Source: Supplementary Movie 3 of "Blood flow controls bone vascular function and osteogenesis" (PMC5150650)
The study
The authors examine how blood vessels are organised in mouse long bones, how they behave in living animals, and whether blood flow and Notch signalling in endothelial cells affect vessels and bone formation.

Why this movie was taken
It is part of the basic description of vessels in untreated, growing bone. A 10-day-old Flk1-GFP knock-in mouse was anaesthetised, the skin and muscle over a metatarsal were dissected away, and the vascular front, next to the growth plate cartilage, was imaged on a laser scanning confocal microscope. Green is GFP in endothelial cells, so it shows blood vessels; cartilage and other cells are unlabelled. In this region, vessel columns are joined at their ends by loop-like arches. There is one panel, with no printed clock, scale bar or labels; orientation is not stated. The caption gives a 7 h recording, played at 5 frames per second; the methods give a scan every 5-10 min, but 106 frames over 7 h would be about 4 min apart, so the exact interval is uncertain.

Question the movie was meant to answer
Do the vessels at the vascular front change shape over several hours in the living animal, and if so, where and how?

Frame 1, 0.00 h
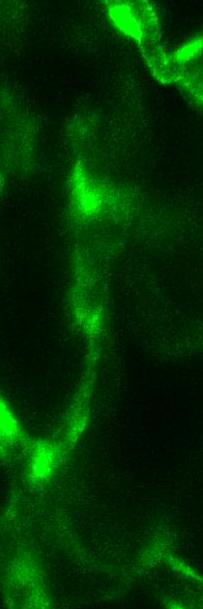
Growing long bone depends on capillaries that advance against the growth plate. In other work, hypertrophic chondrocytes there release VEGF, which endothelial cells sense through the receptor Flk1 (VEGFR2), while the vessels bring oxygen and osteoprogenitor cells to the cartilage being replaced by bone. GFP from the Flk1 locus marks these endothelial cells and shows where the gene is active, but not blood flow or receptor signalling. The vessel columns are joined by arches at their ends, so the front must lengthen while keeping a perfusable circuit. The recording asks whether it does so by sprouting from single tip cells, by bulging of the vessel wall, by fusion between neighbours, or hardly changes over hours.

At the start, one vessel segment already has an open tube, seen as two labelled walls around a dim lumen near a junction. A slender endothelial strand runs from a brightly labelled junction into a broader, fainter stretch. Further along it, one intensely labelled cell, probably with its thick cell body in focus, tapers to a point toward a faint patch of signal. That taper could be a protrusion or just the in-focus edge of a vessel passing through the optical plane; only later frames can tell. The unlabelled spaces probably hold cartilage, bone matrix and marrow cells.

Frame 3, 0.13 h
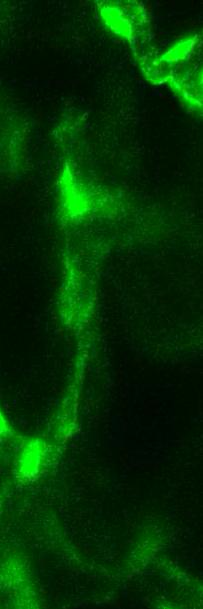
The vessel network keeps its connections over these roughly eight minutes: no new branch, fusion or break appears. The labelled cells and junctions shift sideways together, so this is movement of the living tissue or the stage, not endothelial migration.

The broader stretch of the column now shows two brighter edges converging where it narrows, which suggests a hollow segment leading into the slender strand. The intensely labelled cell keeps its taper, and the faint patch beyond it resolves into thin, angular, forked edges. Endothelium therefore probably continues past this cell, making its point less likely to be the end of the column. The forked edges could be exploratory protrusions, which endothelial cells elsewhere can extend within minutes. However, a fine vessel edge elsewhere fades over the same interval, so a slight focus change could have revealed them. Growth would require them to lengthen or make contact in later frames.

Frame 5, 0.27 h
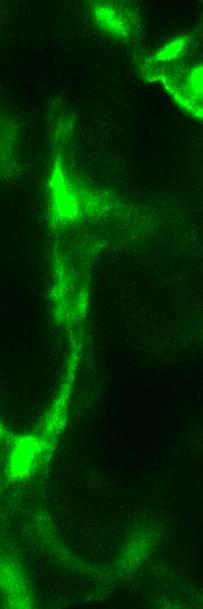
The column keeps its existing route, and its hollow architecture is now clearer. In the broad stretch, two labelled walls flank a dim interior. One wall curves away sideways opposite the intensely labelled cell, from which a fainter band of endothelium extends in the same direction. That cell therefore probably sits in the wall where the lumen opens into a side branch or arch, rather than leading a sprout.

The forked endothelium beyond it becomes narrower and changes outline, but its reach past the cell's taper barely increases. Small edge movements are possible; net extension is not established. The slender strand brightens, and the compact bright spot near the junction becomes a longer streak. This could be an endothelial cell body spreading along the strand, but neighbouring vessels fade while a deep arch sharpens, so a focus shift explains it at least as well. Continuity between strand and junction does not show whether blood passes through.

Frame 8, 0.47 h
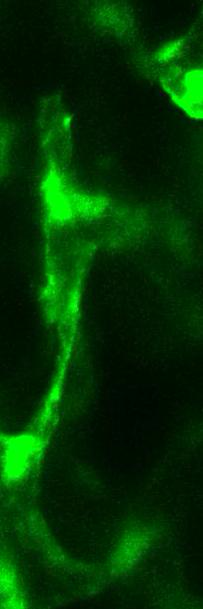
The column now looks tubular along more of its length, and beyond the intensely labelled cell the endothelium appears as a blunt pouch: two labelled edges enclose a dimmer interior, with one small bright point on the side wall. The earlier forked edges are therefore better read as walls of a hollow, bulging end than as exploratory protrusions. The pouch widens slightly, but its reach past the cell barely changes, so outward growth is not yet shown.

The slender strand also shows paired edges where it meets the broad stretch and near the junction, so lumens probably taper into it from both ends; whether they meet, or carry blood, is unresolved. A compact bright spot within the strand at 0.40 h is already drawn out into a streak at 0.47 h, possibly endothelial cytoplasm shifting along the wall. The endothelium beside the intensely labelled cell brightens along the side branch, but a neighbouring vessel steadily fades, so a slow focus shift may be revealing these structures rather than cells remodelling them.

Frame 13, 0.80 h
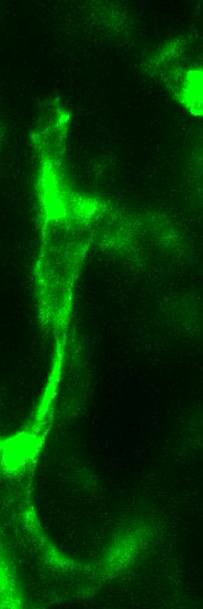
The column's endothelium is probably shifting its wall locally, but the front does not advance. The pouch beyond the intensely labelled cell becomes more angular: a small point appears on its outer side by about 0.67 h and persists, opposite the lasting bright spot, while the base narrows. Its far edge stays put, so endothelial cells there may be reshaping their margins or extending short protrusions without lengthening the vessel.

Further back, the lumen of the broad stretch now ends bluntly, and the strand loses its paired edges to become one dense band. The junction between them dims from about 0.53 h, then partly recovers by 0.80 h, so this is not a break. A faint endothelial veil runs alongside the strand, so it may be one wall of a wider, out-of-focus tube; my earlier reading of lumens tapering into it is less secure. Continued fading of a neighbouring vessel as the deep arch sharpens still makes focus drift a serious alternative.

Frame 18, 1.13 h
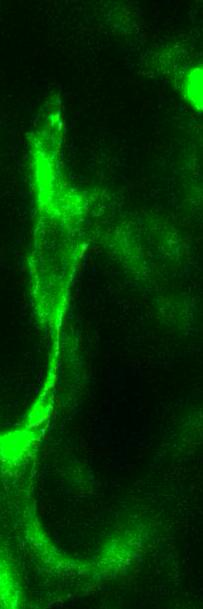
The endothelium is rearranging where the column meets its side branch, while the front still does not advance. At 0.80 h a dim gap separated the intensely labelled cell from the side-branch endothelium. It fills by about 0.93-1.00 h, and by 1.13 h the cell is a narrower spindle along the wall, its broad base blending into the branch. The cell may be spreading or sliding around the branch mouth, or its neighbour may be moving over it; cytoplasmic GFP cannot show their boundary. The pouch keeps its reach beyond this cell, because both shift together with the column. Its small side point rounds up near 1.00 h, then flattens, more like a transient edge movement than a growing sprout.

The wall leading from the strand to the branch mouth becomes a sharper, continuous edge. Near the junction the strand again splits into fine paired edges, so its solid appearance at 0.80 h was not stable evidence of lumen closure. Slight focus changes remain likely there.

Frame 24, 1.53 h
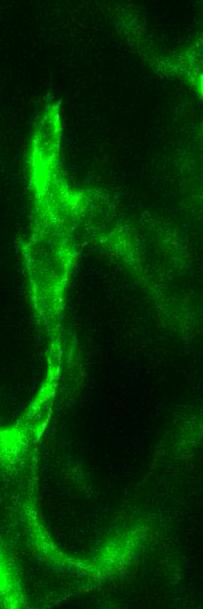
The narrow connecting segment now looks more like a thin, changeable tube than a solid strand. Near the junction, a small dim pocket appears beside the bright endothelium at 1.20 h, then lengthens between two walls and persists. Over the same period, the densest signal shifts from beside the junction toward the front, and by 1.47-1.53 h paired edges also appear at the strand's far end. Endothelial cells may be sliding or redistributing cytoplasm around a narrow lumen, although a focus shift through a tilted tube could produce the same sequence. Neither shows that lumens join or that blood flows.

At the front, the pouch now has walls around a dim core, supporting a hollow end. A faint spike appears at its tip from about 1.40 h, possibly a filopodium, but the pouch's bright body does not advance. At the branch mouth, the wall loses its long, sharp edge and thickens, while the side branch can be followed farther; this may be remodelling or focus drift.

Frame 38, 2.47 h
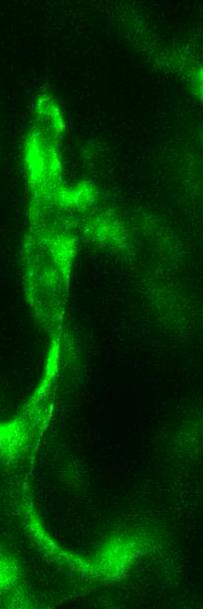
The endothelium at the front compacts forward and sends out a brief, long filopodium-like spike, while the network's connections hold. From 1.53 to about 2.00 h the rear of the intensely labelled wall cell withdraws from the branch mouth by at least half a column width, farther than its front moves, so its cell body is probably sliding and shortening toward the tip. The pouch narrows and carries short paired points from about 1.87 h. At 2.20 h one of these becomes a thin spike about half a column width long, which retracts by 2.40 h; a rounded cap then encloses the dim core by 2.47 h. The cap ends about a fifth of a column width ahead of the 1.53 h tip, although the branch corner stays put, so there is a small net advance.

At the branch mouth, endothelium on the front-facing side lengthens into a bar by about 1.80 h and persists, while signal along the opposite wall gathers into a wedge by 2.00-2.13 h. The dim passage between them supports a shared lumen, although the branch's fading outer wall suggests some focus change.

The strand's dense endothelium continues forward and closes the paired edges near the broad stretch into one spindle. The pocket I read as the strand's lumen may instead be the three-way junction's interior.

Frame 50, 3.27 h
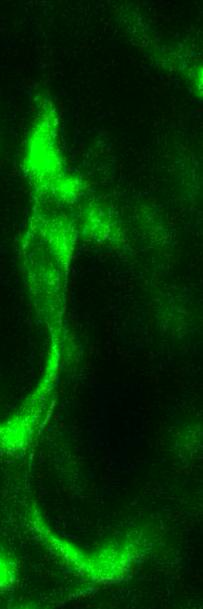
The endothelium at the front condenses from an open-looking pouch into a compact, pointed end, without advancing. Its two walls flank a clear dim core until about 2.73 h. They then draw together from 2.87 h, leaving only a narrow cleft by 3.13 h and one dense mass by 3.27 h, while the rounded cap becomes a taper. A faint spike stands ahead of the end from about 2.80 h, so protrusion continues while the lumen narrows. The wall cells may be contracting or sliding together and squeezing the lumen, perhaps with shifting cell bodies adding thickness. The column lumen and side-branch passage stay visible, which argues against a uniform focus change, but a tilted tip could still leave the plane, and saturated signal could hide a slit. The hollow end is therefore not a stable state in this view, and true closure is unproven.

The bar at the branch mouth shortens and rounds up over the same period, reversing its earlier elongation while the passage beside it persists. These endothelial cells are probably remodelling back and forth rather than steadily extending. The fine edge to the deep arch becomes patchy, more likely from focus change than breakage.

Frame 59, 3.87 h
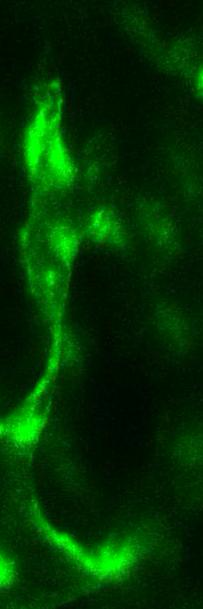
The front's endothelium reverses its condensation and spreads back into a hollow end, so the dense mass at 3.27 h was a passing state. By about 3.50 h the rounded bar at the branch mouth has merged with the base of this mass, leaving one intense wall beside a dimmer one. The second wall then brightens, and a cleft sharpens between them by 3.73-3.87 h, widening toward the column lumen. The bar's endothelium was probably drawn or slid into the pouch wall, because it moves toward the front as the dim passage behind it widens while the side branch stays put.

The pointed tip broadens from 3.47 h into a blunt, open meshwork with small bright points, perhaps ruffling cell margins or a thin cap. Its edge reaches about a quarter of a column width past the cap at 2.47 h, while the branch corner and neighbouring vessel hold still, so the extension is net and not only recovery from the contraction. By 3.60-3.87 h a faint, pointed veil reaches farther still, probably thin protruding membrane exploring ahead of the hollow end. A tilt of the tip through focus could contribute to the reopening.

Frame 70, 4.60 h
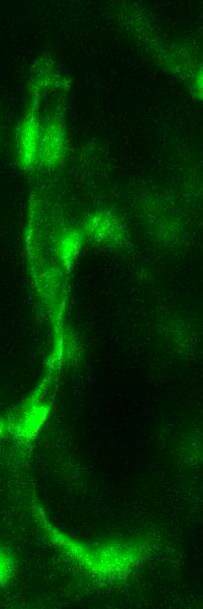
The endothelium at the front opens into a clear, closed-ended chamber as its thick cell bodies move away from the branch mouth. The trailing edge of the two wall masses moves forward by about half a column width while the branch corner stays fixed, leaving a longer thin-walled stretch behind them. These cells are therefore probably migrating or being drawn along the vessel wall toward the front, not only changing shape.

The masses first close most of the cleft between them by 4.00-4.13 h, while a small dim window appears nearer the tip. From 4.27 h that window enlarges as the meshwork resolves into thin side walls and a transverse cap. By 4.60 h the masses lie side by side as separate ovals, probably endothelial cell bodies in opposing walls, with thinner cytoplasm stretched around the lumen ahead of them. This favours a bulging vessel tip over a solid sprout. Pressure could help inflate such an end, as blood pressure does in expanding zebrafish vessel lumens (PMC11841990), but flow is not visible here.

The cap's reach hardly changes, but the veil beyond it thickens and rounds up from about 4.30 h, probably protruding membrane. A focus shift could sharpen the chamber, but not easily explain its progressive widening. At the branch mouth, the remaining wall endothelium condenses into a compact spindle, while column and side branch stay connected.

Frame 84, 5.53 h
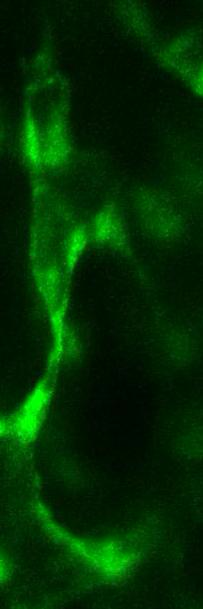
The endothelium at the front keeps its hollow end and extends a longer, finer process ahead of it, while the chamber itself does not advance. The veil beyond the cap becomes pointed from about 5.20 h and carries a faint spike, longest near 5.33 h at more than half a column width beyond the veil. This is probably a filopodium-like protrusion, so a blunt, lumenised end can evidently bear one without becoming a solid sprout. Meanwhile the cap thins, and the two intense wall masses send tapers forward along the chamber's sides, as if the cells were stretching around its lumen. Their trailing ends stay level, so the earlier forward movement has paused.

At the rear junction, the dense endothelium moves about half a column width toward the front between 4.60 and 4.75 h, entering the pocket between the strand's walls and filling part of it by 4.93 h. It then keeps its length but dims and tapers by 5.53 h. Nearby vessels hardly move, favouring cell sliding or cytoplasmic redistribution, although tilt remains possible. The strand's walls stay paired ahead of it until about 5.20 h, then become harder to separate.

The branch-mouth spindle elongates again, and a faint line becomes visible trailing from the side branch, either a thin process or another vessel wall entering focus.

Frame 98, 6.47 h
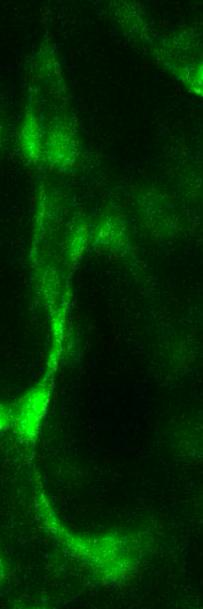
The endothelium at the front converts its flat-capped chamber into a tapered one, with the lumen probably extending into the base of the process ahead. From 5.67 h the transverse cap loses its sharp edge, and by 6.00 h the side walls run forward and converge beneath the protrusion, forming a cone by 6.33-6.47 h. The body of the process moves about a quarter of a column width forward, while its faint spike grows no longer, so the closed end is mainly reshaping behind an existing protrusion. The cone's dim core grows hazy late on, so its lumen may be narrowing or leaving focus. The two wall masses shorten into separate ovals, reversing their forward spread.

At the rear junction, the dense endothelium loses its taper and becomes a blunt body by 5.87 h, its leading edge receding only slightly. A dim pocket reopens between the strand's walls just ahead of it and persists until about 6.20-6.33 h, before narrowing. The cells there probably keep their position and change shape at their front edge.

The column stays traceable, but one wall sharpens while the opposite wall near the branch mouth fades, suggesting tilt rather than detachment.

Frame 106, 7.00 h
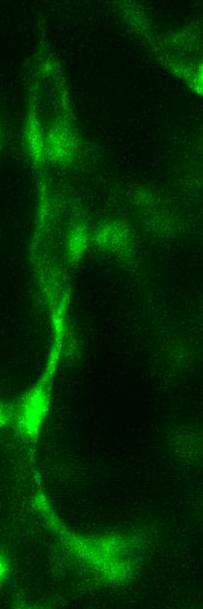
The endothelium at the front reopens its chamber behind the fine process. The hazy core clears gradually from about 6.73 h, and by 6.93-7.00 h thin side walls enclose a dim oval lumen with a small bright cap. The haze at 6.47 h was therefore not lasting lumen loss, although focus may have added to it. One wall mass lengthens into a spindle that meets the column wall, while its partner stays rounded and the cleft between them narrows, so cell bodies are probably still shifting along the walls. The tip's reach does not increase, and the spike remains faint.

Branch mouth and side branch barely change. The dense endothelium at the rear junction becomes slightly more compact, and beads along the edge to the deep arch sharpen without a clear break.

Over 7 h, then, this vessel repeatedly reshapes a hollow, blunt end that bears fine protrusions, and it does advance. Since 2.47 h the cap has moved about two-thirds of a column width and the wall cell bodies about half, while the branch corner and neighbouring vessel front stay nearly still. That fits a bulging end with forward-moving wall cells better than a solid sprout, but neither fusion with a neighbour nor blood flow is shown.

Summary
Endothelial cells build columns and arches that bring blood, oxygen and bone-forming cells to the growth plate; in other work cartilage VEGF draws them forward, and neighbouring buds fuse into new arches (PMC10435078). Here Flk1-GFP shows one column end reshaping and advancing while its traceable connections persist. A possible forked protrusion at the start reads by 0.47 h as a hollow pouch with labelled walls. A long spike appears at its tip at 2.20 h and retracts by 2.40 h. The pouch gains a rounded cap by 2.47 h, condenses to a dense point by 3.27 h, and opens into a clear closed chamber by 4.60 h. A longer process stands ahead of it by 5.33 h; the chamber tapers by 6.47 h and is open again at 7.00 h.

Between 2.47 and 7.00 h the cap moves forward about two-thirds of a column width and the wall cell bodies about half, while the branch corner and neighbouring vessel front stay nearly still. Most of the cell-body movement is over by 4.60 h. Endothelium at the branch mouth joins the tip wall, and that at the rear junction also ends nearer the front. Focus changes limit the early comparisons most.

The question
The movie answers partly. Yes, the endothelium changes shape over hours, most clearly at the column's closed end. It does so by repeated opening, narrowing and modest lengthening of a blunt, hollow end that carries fine protrusions, with cell bodies moving forward in its walls: compare 2.20, 2.47, 3.27, 4.60, 5.33 and 7.00 h. This favours bulging of a lumenised vessel over a solid sprout led by a single cell. In another recording from this study, injected dextran lies between GFP-labelled walls of metaphyseal vessels, which supports reading dim cores as lumens, though not proof for this tip. Smaller changes occur at the rear junction, while neighbouring vessels change little after the first 1.5 h. The movie does not show fusion with another vessel, blood flow or cell division, and one column in one animal cannot establish how the front usually grows.

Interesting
First, the tip lumen seems to close within about 0.4 h (2.87 to 3.27 h), partly reopens by 3.87 h, and a chamber forms nearer the tip by 4.60 h. Changing pressure or wall-cell contraction could drive this. I am moderately sure of the shape change, less of true closure. Fast z-stacks with an injected plasma dye, with and without actomyosin inhibition, would test it.

Second, the front-facing bar of the branch mouth merges into the tip wall by about 3.50 h, and the wall cells then leave a thin-walled stretch behind them. Cells may be moving from the branch to supply the tip, which would lengthen the column without division. Forward movement of labelled endothelium is likely; the identity of individual cells is not, because cytoplasmic GFP hides their borders. Sparse nuclear and membrane labels would settle it.

Third, a hollow, closed end bears filopodium-like spikes, one brief (2.20 h) and one more lasting (5.20 to 7.00 h), so guidance sensing and lumen maintenance may coexist. I am fairly confident of the processes, not of their identity. Membrane and actin reporters, with local VEGF blockade, could show whether they guide extension.

